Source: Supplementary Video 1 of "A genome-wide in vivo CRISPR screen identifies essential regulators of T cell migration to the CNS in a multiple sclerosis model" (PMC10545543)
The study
The authors use CRISPR gene editing in a rat model of multiple sclerosis, in which T cells reactive to myelin basic protein are transferred into Lewis rats, to study how T cells travel to the central nervous system.

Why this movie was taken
To compare Grk2-knockout and control T cells, co-injected intravenously in equal numbers, within one living anaesthetised rat. Two-photon imaging of the spinal cord leptomeninges; maximum projection of a stack about 100 µm deep. Control cells (BFP) are lilac/magenta, Grk2-knockout cells (EGFP) green; blood plasma, labelled with injected Texas Red dextran, is gray and shows the vessels. Open arrowheads are the authors' marks on selected cells, coloured by cell type. One panel; printed clock 0.0 to 59.7 min, 131 frames, about 0.46 min apart if evenly spaced. Scale bar 50 µm.

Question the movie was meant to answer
Where are the two kinds of T cell relative to the vessels, and how do they move over time?

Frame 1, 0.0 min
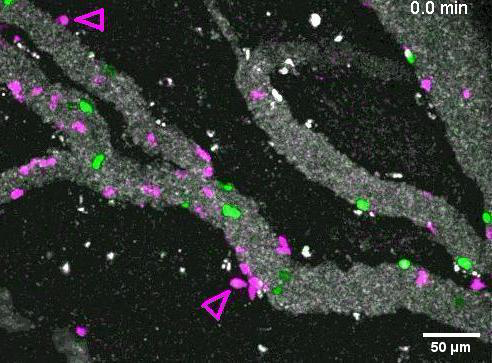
The spinal cord's leptomeningeal vessels are a gateway through which myelin-reactive T cells leave the blood. Known from other work, such cells slow and attach to the endothelium through integrins such as VLA-4, crawl along the luminal wall under chemokine cues, then cross into the meninges, where macrophages can present antigen to them. GRK2 phosphorylates active G-protein-coupled receptors so that they are desensitised and internalised. One target is S1P1: in S1P-rich blood, GRK2 helps lymphocytes shed this receptor and overcome the pull back toward plasma. Loss of GRK2 might therefore hinder exit, and co-injected control cells test this in the same vessels.

At the start, both populations are associated with vessels. Many T cells overlie the dextran-filled lumens or line their edges, some elongated along the wall, as expected of adherent cells, though one frame cannot show crawling and the projection cannot separate cells inside a vessel from those above or below it. Two marked control cells lie just beyond the plasma border, probably already extravasated, whereas the clearly visible knockout cells all overlie or touch vessels. Controls outnumber knockouts here despite equal injection. Plasma remains largely confined, without obvious bulk leakage; the bright extravascular bodies are possibly phagocytes holding dextran.

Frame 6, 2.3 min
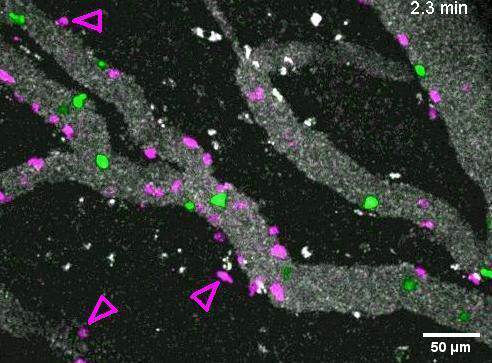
Both T cell populations are now clearly crawling on or near vessel walls. Several knockout and control cells shift step by step by roughly 13–18 µm in 2.3 min, or 6–8 µm/min, along vessel borders or across the projected lumen. Free-flowing cells would be swept away between frames, so this steady displacement implies adhesion with active, probably integrin- and actin-driven, crawling. GRK2 loss therefore does not abolish attachment or motility, and any defect may lie in the later crossing step. Two knockout cells near the vessel junction come to overlap, possibly in contact or merely at different depths.

Beside the bend, the marked control cell moves about 13 µm away from its starting position and lies further from the plasma border, elongated, which strengthens the reading that it has extravasated. The upper marked control cell stays put, perhaps pausing on meningeal matrix or a phagocyte. A third control, parked at the edge of a separate, faintly labelled small vessel since the start, is newly marked by the authors. No knockout cell is clearly seen leaving, though 2.3 min is too short to judge.

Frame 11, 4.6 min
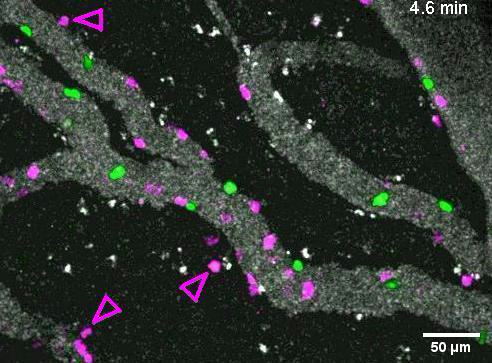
Both T cell populations keep patrolling the vessel walls. Neighbouring cells in the same vessel move in opposite directions, which passive drift with blood flow would not produce, so their motility must be active. Two knockout cells near the junction and bend move roughly 12–15 µm to the plasma border and sit there rounded. They may be trying to cross, or simply be attached to the side wall; neither has separated from the plasma.

Another knockout cell appears suddenly within the neighbouring vessel, stays under a minute, then vanishes as one appears about 90 µm away. This probably reflects brief adhesion, release into flow and recapture, although two different cells could explain it.

The marked control cell beside the bend migrates another 12 µm or so through the meninges, at about the pace of the crawlers. An unmarked control cell nearby is now clearly beyond the border too, while the upper marked cell remains parked. So far, detached extravascular cells are recognisably controls only.

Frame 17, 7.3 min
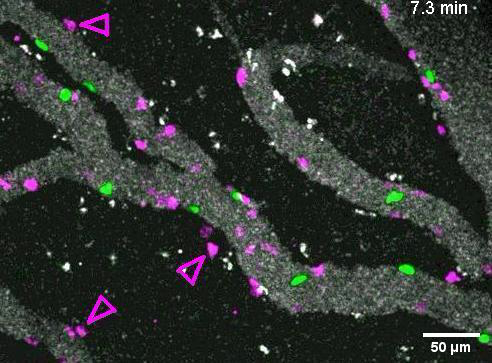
Wall contact is reversible for the Grk2-knockout cells, and reaching the vessel edge does not commit them to leaving. Of the two that sat rounded at the plasma border, the one at the bend spreads and crawls about 13 µm back over the lumen, passing a control cell moving the other way. That favours attachment to the side wall over attempted crossing. The one near the junction elongates along the wall and comes to abut a control cell, still without separating. A third knockout crawls to the border at roughly 7 µm/min, while one in the neighbouring vessel disappears by 5.0 min, probably released into flow, though it could have left the imaged depth.

Outside, the marked control cell changes shape and turns, travelling about 14 µm roughly alongside the vessel rather than farther away, which fits amoeboid searching of the meninges. The upper marked control is no longer parked but shifts about 6 µm beside its vessel. Clearly detached cells remain controls only.

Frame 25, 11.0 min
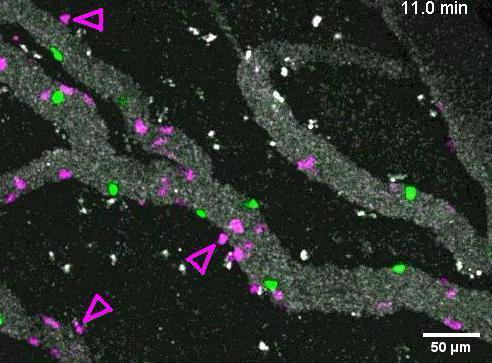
Leaving the blood does not commit a control T cell to the deeper meninges. The marked control beside the bend meets or overlaps a dimmer control neighbour, stretches, then comes back about 13 µm to the plasma border. It is probably crawling on the outer vessel wall, where perivascular phagocytes could present antigen; the projection cannot show re-entry.

Inside, the Grk2-knockout cells stay motile but without net exit. The one at the bend crosses the projected lumen to the lower border, about 25 µm at nearly 7 µm/min, and stops beside a control and a dextran-bearing body. The one near the junction parts from its control partner and rounds up at the border. Another downstream creeps about 11 µm one way, then reverses. Such back-and-forth fits searching for an exit site, or cells that cannot complete crossing.

A knockout in the large vessel fades by 9.2 min, but the controls there also dim later, so a focus shift may explain these losses better than detachment.

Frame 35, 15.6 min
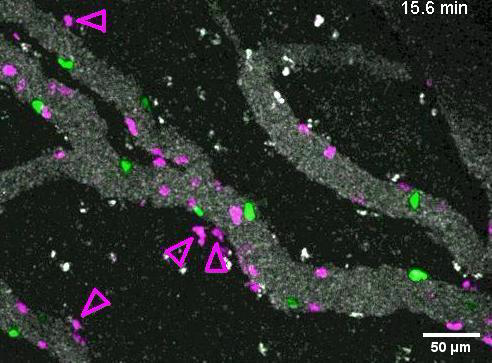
Control T cells are now searching the perivascular meninges beside the bend, while the Grk2-knockout cells keep crawling without a visible exit. The first marked control did not settle on the vessel: it meets or overlaps another control, separates again by 13.3 min and ends clearly outside, about 20 µm from where it was, bent and irregular as in amoeboid migration. A second marked control shows outside the border from 11.5 min, next to dextran-bearing bodies. Its signal builds up there over about a minute and a half, directly beside a control lying on the plasma edge, so it may be crossing outward, although the dim neighbour already outside could contribute and no passage through the wall is resolved. It then moves about 20 µm toward the first. Pausing near likely phagocytes could allow antigen contact.

Among the knockouts, those at the bend's upper edge and near the junction turn back over the lumen, the latter covering about 24 µm. Another stays at the border throughout. Wall contact and motility at 5 µm/min are thus intact, which keeps suspicion on the crossing step, though few knockouts are sampled.

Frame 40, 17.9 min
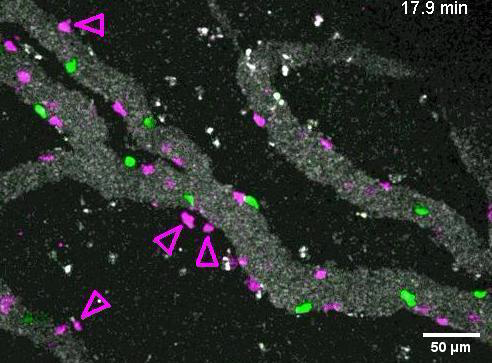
Blood-borne control T cells are being recruited while adherent cells keep patrolling. In the neighbouring vessel, a control appears near its upper turn at 16.5 min; one lies about 45 µm along by 17.0 min and then almost stops. If it is one cell, that pace, more than ten times crawling speed, suggests flow-driven rolling followed by firm, probably integrin-mediated, arrest. Two bright controls in the side branch at 16.1 min are gone by the next time point, so capture is often brief.

Beside the bend, the two marked controls touch or overlap, separate by 17.0 min and shift about 16 and 10 µm the same way along the outer vessel border, perhaps following a shared perivascular cue.

Grk2-knockout cells remain fast: one crosses the projected lumen of the downstream vessel, about 21 µm at 9 µm/min. Another reaches the bend's upper border still touching its control partner and elongates there, while the junction cell rounds up at the cleft between vessels. Both may straddle the plasma edge, but side-wall attachment looks the same, so neither counts as an exit.

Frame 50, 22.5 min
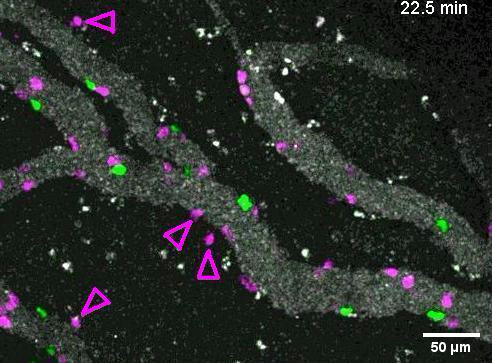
Control T cells are probing the tissue around the vessels, while Grk2-knockout cells that reached the plasma edge mostly keep crawling or turn back. Beside the bend, the first marked control stretches to about 24 µm along the outer border by 20.2 min, then compacts against it, probably amoeboid protrusion and retraction (a second overlapping cell is possible). Its partner also stretches, then moves off the border. The upper marked control shifts about 12 µm and now sits clear of its vessel.

Both ambiguous knockouts return over the lumen: the cleft cell beside a control, and the bend cell after its control partner crawls away about 39 µm. Neither was exiting. Another knockout follows the downstream border for about 37 µm (8 µm/min) without detaching, so motility remains intact. One in the small vessel by the parked control lies at the plasma edge, unresolved.

Three control signals appear in a row in the neighbouring vessel within a minute: newly captured cells, or one rolling cell caught at successive depths.

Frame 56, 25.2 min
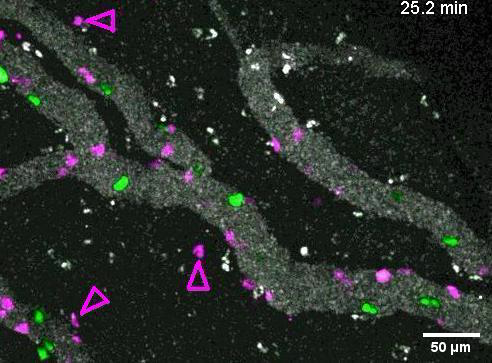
Control T cells can move both away from and back against the vessels once outside. Beside the bend, the first marked control fades as it moves onto the projected plasma and loses its arrowhead after 23.9 min. It probably slipped over or under the vessel or left the imaged depth; re-entry into blood cannot be shown. Its partner crawls about 14 µm deeper into the meninges, at some 5 µm/min, so the two do not keep following a shared path.

Inside, Grk2-knockout cells remain motile. In the upper vessel, one passes a control moving the opposite way, so their contact was brief. The junction cell also separates from its control neighbour. Downstream, one knockout travels about 20 µm and another turns off the border over the lumen; none visibly exits.

The three control signals in the neighbouring vessel are gone by 22.9 min, which argues against stable capture and favours transient rolling or tethering. Beside the parked control, a second control appears at the vessel edge, its position unresolved.

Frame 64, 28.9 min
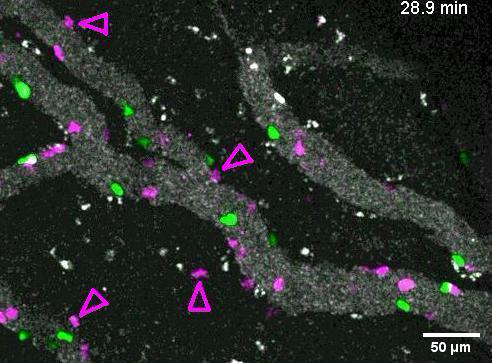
Another control T cell is probably leaving the blood, as a faint one at the upper vessel's edge brightens and stands at the border by 28.9 min, newly marked by the authors. It may be emerging through the wall or crawling along its outside. Beside it, a dim Grk2-knockout cell also reaches the border, and a second does so at the bend's outer edge. Neither has clearly detached, and similar cells turned back before.

A faint knockout signal appears from 26.6 min away from the vessels now visible, but it lies over the large vessel seen at the start, whose plasma has since faded as it left focus or lost label. It is therefore probably still on that vessel, and recognisably detached cells remain controls only.

Outside, the marked control near the bend migrates about 19 µm deeper at 5 µm/min, then spreads sideways, as in amoeboid probing. The upper one returns to its vessel's border.

Knockouts still attach and crawl: one appears in the neighbouring vessel by 28.5 min, probably captured from flow, and another covers about 29 µm downstream.

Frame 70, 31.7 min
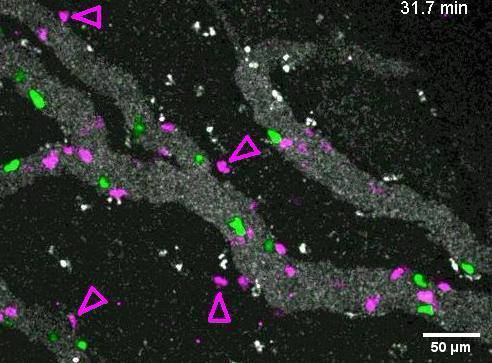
A control T cell has now very probably completed exit. The marked one at the upper vessel's edge moves about 10 µm outward and separates from the plasma border, changing shape as it goes, although the crossing itself is not resolved. The dim Grk2-knockout cell beside it instead shifts about 9 µm back over the lumen, and the one at the bend's outer edge stays put. The faint knockout signal over the faded large vessel is lost by about 30.7 min, so it cannot be counted as an exit.

The marked control near the bend reverses, migrating about 20 µm back toward the vessel, which fits searching rather than one-way invasion.

Knockout motility remains intact: downstream, two cells pass in opposite directions, covering about 20–24 µm. Flow still delivers control cells. A 75 µm string of signals in the upper vessel at 30.3 min is probably one moving cell caught at successive depths, and another control jumps about 48 µm to the bend within half a minute, if it is the same cell.

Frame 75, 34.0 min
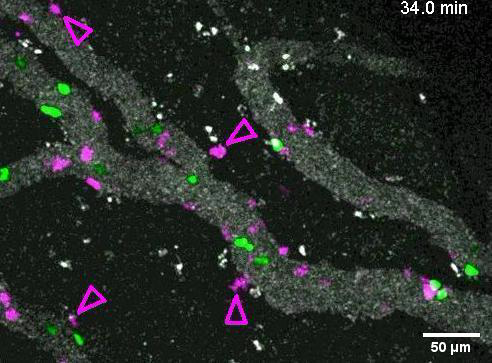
A control T cell is now committed to the meninges at least for the moment: the marked one that left the upper vessel's edge moves another 14 µm or so outward, stretching and then broadening beside dextran-bearing bodies. This strengthens the case for completed exit, and it may be meeting phagocytes. The marked control near the bend instead returns to the vessel border, about 17 µm, and overlaps a second control there, so controls still search to and fro outside.

Both Grk2-knockout cells that had lingered at the plasma edge now crawl back over the lumen, about 14–19 µm at 6–8 µm/min, so neither was exiting. Downstream, two knockouts converge on a control, overlapping it in projection.

Knockouts are also captured only briefly: several signals line the neighbouring vessel's border at 33.5 min, with another about 110 µm along, and most are gone by 34.0 min. They probably reflect rolling or tethering, perhaps by one cell caught at successive depths. Early wall contact thus looks preserved without GRK2.

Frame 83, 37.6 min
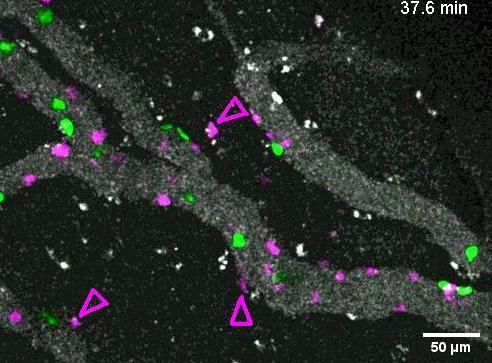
The control T cell that left the upper vessel stays outside and has probably met phagocytes. It migrates about 14 µm to the nearby dextran-bearing bodies by 35.8 min and remains beside or overlapping them, sometimes irregular in shape. This pattern fits antigen sampling, although the movie does not show recognition. The marked control at the bend stays against the outer border. The one at the top edge loses its arrowhead after 36.3 min, probably by leaving the field.

Two dim Grk2-knockout cells crawl about 25 µm (some 6–7 µm/min) back to the upper vessel's border, then flatten along its outer edge. Downstream, two more flatten along the border on either side of a control they partly overlap. Flattening fits firm adhesion or an attempted crossing, but none detaches, and the knockout near the small vessel's marked control retreats. In the neighbouring vessel, a control crosses to the opposite border at about 9 µm/min while a knockout there barely moves; elsewhere knockouts crawl well, so this may be a pause.

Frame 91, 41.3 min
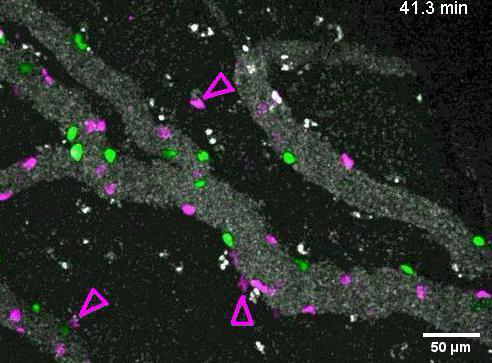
The control T cell that left the upper vessel has broken off its contact with the dextran-bearing bodies and is migrating again. It travels about 26 µm further into the meninges, roughly 7 µm/min and fairly steadily throughout, changing shape and ending beside a fainter dextran-bearing body. Serial visits would fit a cell sampling phagocytes, though other stops are possible. The marked control at the bend barely moves.

The Grk2-knockout cells that had flattened at the plasma edge did not exit. In the upper vessel, one returns over the lumen and the other follows the border for about 27 µm, then rounds up. Downstream, one crawls about 35 µm along the border (9–10 µm/min), so flattening there suited crawling better than attempted crossing.

Flow delivers both types to the neighbouring vessel. A control appears there at 38.5 min and shifts only about 8 µm afterward, probably arrested. A string of control signals lines the vessel's upper turn at 39.0 min and has mostly gone half a minute later, fitting a passing cell caught at successive depths. Knockout signals spaced along the vessel at 39.9 min vanish by 40.8 min, but knockouts elsewhere hold on well, so one event shows no adhesion defect.

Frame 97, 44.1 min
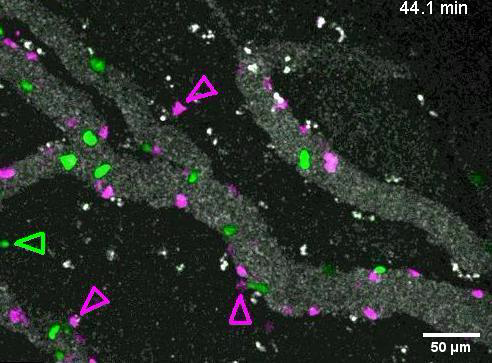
A Grk2-knockout T cell is now recognisable away from the visible vessels: the authors mark one at the field edge at 44.1 min. It is probably extravascular, so detached cells are no longer controls only. Its exit was not seen and it has only just come into view, so it shows at most that losing GRK2 does not make exit impossible. Another knockout, beyond the neighbouring vessel from 43.1 min, lies along the border of the large vessel whose plasma signal has faded, so it is probably still crawling on that vessel.

The control that left the upper vessel turns back toward it, covering about 17 µm at 6 µm/min with lobed, changing outlines, which fits amoeboid searching after its phagocyte contacts rather than one-way invasion. The control at the bend barely moves, while a knockout appears next to it at the plasma edge by 42.7 min, perhaps captured from flow.

Crawling remains intact without GRK2: one knockout follows the downstream border for about 24 µm (9 µm/min), and another in the neighbouring vessel approaches an oncoming control.

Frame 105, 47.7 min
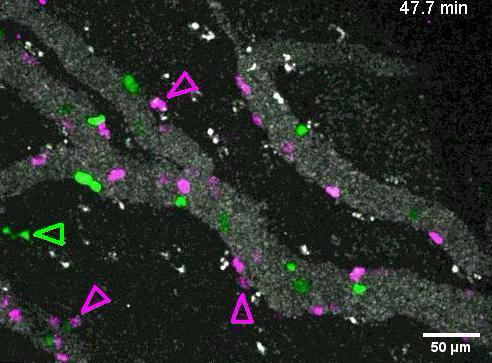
The marked Grk2-knockout T cell is now clearly outside the visible vessels and migrating through the meninges. It advances about 19 µm from the field edge (some 5 µm/min), then stretches into two lobes joined by a thin strand. This fits an amoeboid cell pulling its rear through matrix, although two cells close together are possible. Its pace matches the extravascular controls, so GRK2 loss does not stop interstitial movement; how it exited remains unseen.

The control that left the upper vessel moves another 18 µm back toward it and becomes lobed beside dextran-bearing bodies, perhaps sampling phagocytes again.

Inside, the knockout at the bend crawls about 36 µm over the lumen, so it was not exiting there. Near the junction, two knockouts converge at the lower border and touch or overlap, and a third reaches that border further along. None has detached.

A control appears in the neighbouring vessel at 45.9 min and shifts only about 7 µm afterward, suggesting capture from flow followed by firm adhesion.

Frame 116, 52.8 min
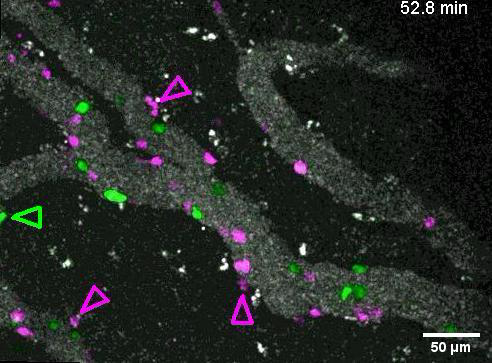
Both T cell types search widely along the vessel walls, again without a resolved exit. One control appears to crawl from the neighbouring vessel into its narrow feeder branch, about 74 µm at some 14 µm/min. This is unusually fast, but its steady course fits guided crawling better than free flow. Other controls cross from the bend to the upper vessel's outer border, or into the cleft between vessels while trailing a thin tail.

The marked Grk2-knockout cell reverses, drawing back about 20 µm to the field edge, mostly by 49.6 min, so its advance was searching rather than one-way invasion. The control outside the upper vessel stretches around dextran-bearing bodies, perhaps probing phagocytes. A knockout overlaps it around 50.5 min but continues along the border, 47 µm in all (9 µm/min), so they may have been on opposite sides of the wall.

The paired knockouts near the junction become one compact outline, either overlapping cells or one lobed cell, and slide 25 µm along the border without detaching. GRK2 loss still spares crawling.

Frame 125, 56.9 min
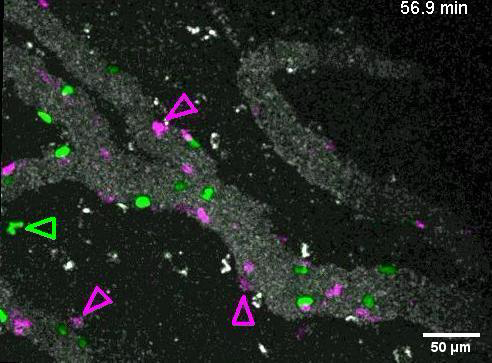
The marked control T cell outside the upper vessel releases its contact with the dextran-bearing bodies and returns to the vessel. It stretches toward the wall by 55.1 min, then its rear retracts and it compacts over the projected plasma edge, about 20 µm from its start. This is typical amoeboid movement; it could be on the outer wall, and re-entry cannot be shown. The marked controls at the bend and small vessel stay parked.

The marked Grk2-knockout cell re-emerges about 15 µm into the meninges, irregular and branched, so it is still searching.

Along the upper vessel's outer border, a knockout and a control meet head-on, each covering about 30 µm at 7–8 µm/min, so crawling looks equal. Another knockout outline resolves into two cells that diverge, one to the plasma border. A dim second signal beside it by 53.2 min favours overlap over division. None visibly exits.

In the neighbouring vessel, a bright control creeps about 15 µm along the wall, and a knockout shows beside another control from 55.5 min. The bright control and this knockout both fade at 56.9 min as the plasma there dims by about a fifth, so a focus shift explains their loss better than detachment.

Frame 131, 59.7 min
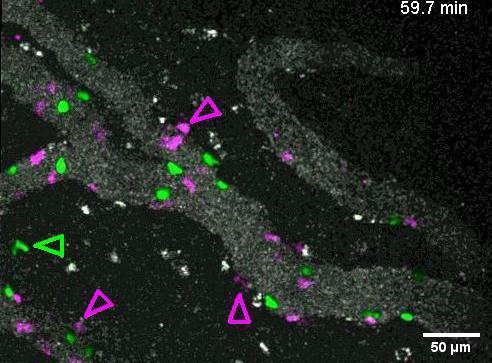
Control T cells outside the vessels keep moving along their outer surface. By 57.8 min the marked control merges in outline with one approaching along the upper vessel's border, and two cells emerge by 59.7 min. If the arrowhead follows the same cell, it travels about 21 µm and is back at the outer edge, which weakens any reading of re-entry. The marked controls at the bend and small vessel stay parked.

The marked Grk2-knockout cell, still branched, migrates another 17 µm through the meninges (6 µm/min), confirming that interstitial motility survives GRK2 loss.

Inside, one knockout crawls about 29 µm to the border near the bend (10 µm/min), while others leave borders for the lumen. In the neighbouring vessel, the knockout that had faded is visible again by 57.4 min beside the same control, so it had probably only left focus. It then crawls about 15 µm along the wall at 6–7 µm/min, with the control close by.

The hour thus shows knockouts adhering and crawling normally. Marked extravascular cells are mostly controls, which fits impaired crossing through retained S1P1, but no knockout crossing was resolved and S1P1 was not imaged.

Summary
Leptomeningeal vessels let myelin-reactive T cells adhere, crawl and leave the blood. In other work, integrins hold these cells to endothelium, and GRK2 helps lymphocytes overcome S1P1's pull toward plasma (PMC7913175). Here, control and Grk2-knockout cells crawled along vessel walls from the first minutes, typically at 5–10 µm/min, often in opposite directions or reversing, so their motility was active. Flow delivered further cells of both types: some arrested, many vanished within a minute. Reaching the plasma edge rarely led further, and most cells there turned back. One control probably exited between 28.9 and 31.7 min, and another may have done so near the bend from 11.5 min. The first visited dextran-bearing bodies (34.0–37.6 min), searched the meninges and returned to the outer vessel border by 59.7 min. Other extravascular controls wandered similarly or stayed parked. One knockout entered view outside the vessels at 44.1 min and migrated to and fro with amoeboid shape changes. Losing GRK2 therefore spared adhesion, crawling and interstitial movement, while exit remained rare and possibly reduced.

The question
The movie answers this partly. Both cell types were mostly on or near vessels throughout, and both crawled at similar speeds, a part the successive time points show clearly. Marked cells beyond or at the plasma border were mainly controls: two at 0.0 min, three at 2.3 min, four at 15.6 min, four at 28.9 min (some touching vessels) and three at 44.1 min. Only one knockout was marked outside, from 44.1 to 59.7 min. This fits impaired crossing without GRK2, but it rests on few, author-selected cells, and controls were initially more numerous. The projection cannot separate luminal from overlying cells, no knockout crossing was resolved, and S1P1 was not imaged. The paper's companion movie, with outlined vessels and tissue crowded with T cells, points the same way: at about 7 min, knockouts made up roughly two thirds of the cells over the vessel but under a third of those outside it.

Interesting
1. Extravascular cells repeatedly returned to the vessel (for example 7.3–11.0, 28.9–34.0 and 52.8–59.7 min). In other work, such cells keep scanning the outer vessel surface after leaving the blood (PMC5116921). The outer wall may supply chemokine or antigen cues. The returns are well supported, their cause is not. Depth-resolved tracking with chemokine-receptor blockade, compared against random-walk models, would test this.

2. The newly exited control stopped at several dextran-bearing bodies, lingering and changing shape (34.0–56.9 min). It may have been sampling phagocytes for antigen, as described in other work (PMC5116921). Contact is likely but recognition is a guess. Calcium or NFAT reporters in the T cells, with MHC class II blockade and a phagocyte marker, would test it.

3. Knockouts rose from about 28% of detected cells in the central part of the field, nearly all vessel-associated, in the first 5 min to about 55% in the last 5 min. Controls fell by about half, from about 20 to 10 per time point, without dimming much, while knockouts rose from about 8 to 12. Failed crossing could make knockouts accumulate on the wall, but the lost controls did not collect outside within view, so detachment or changed delivery could also explain it. Confidence is moderate for the shift and low for its cause. Counting both types by depth in several rats, normalised to their blood ratio, with and without S1P1 blockade, would test this.

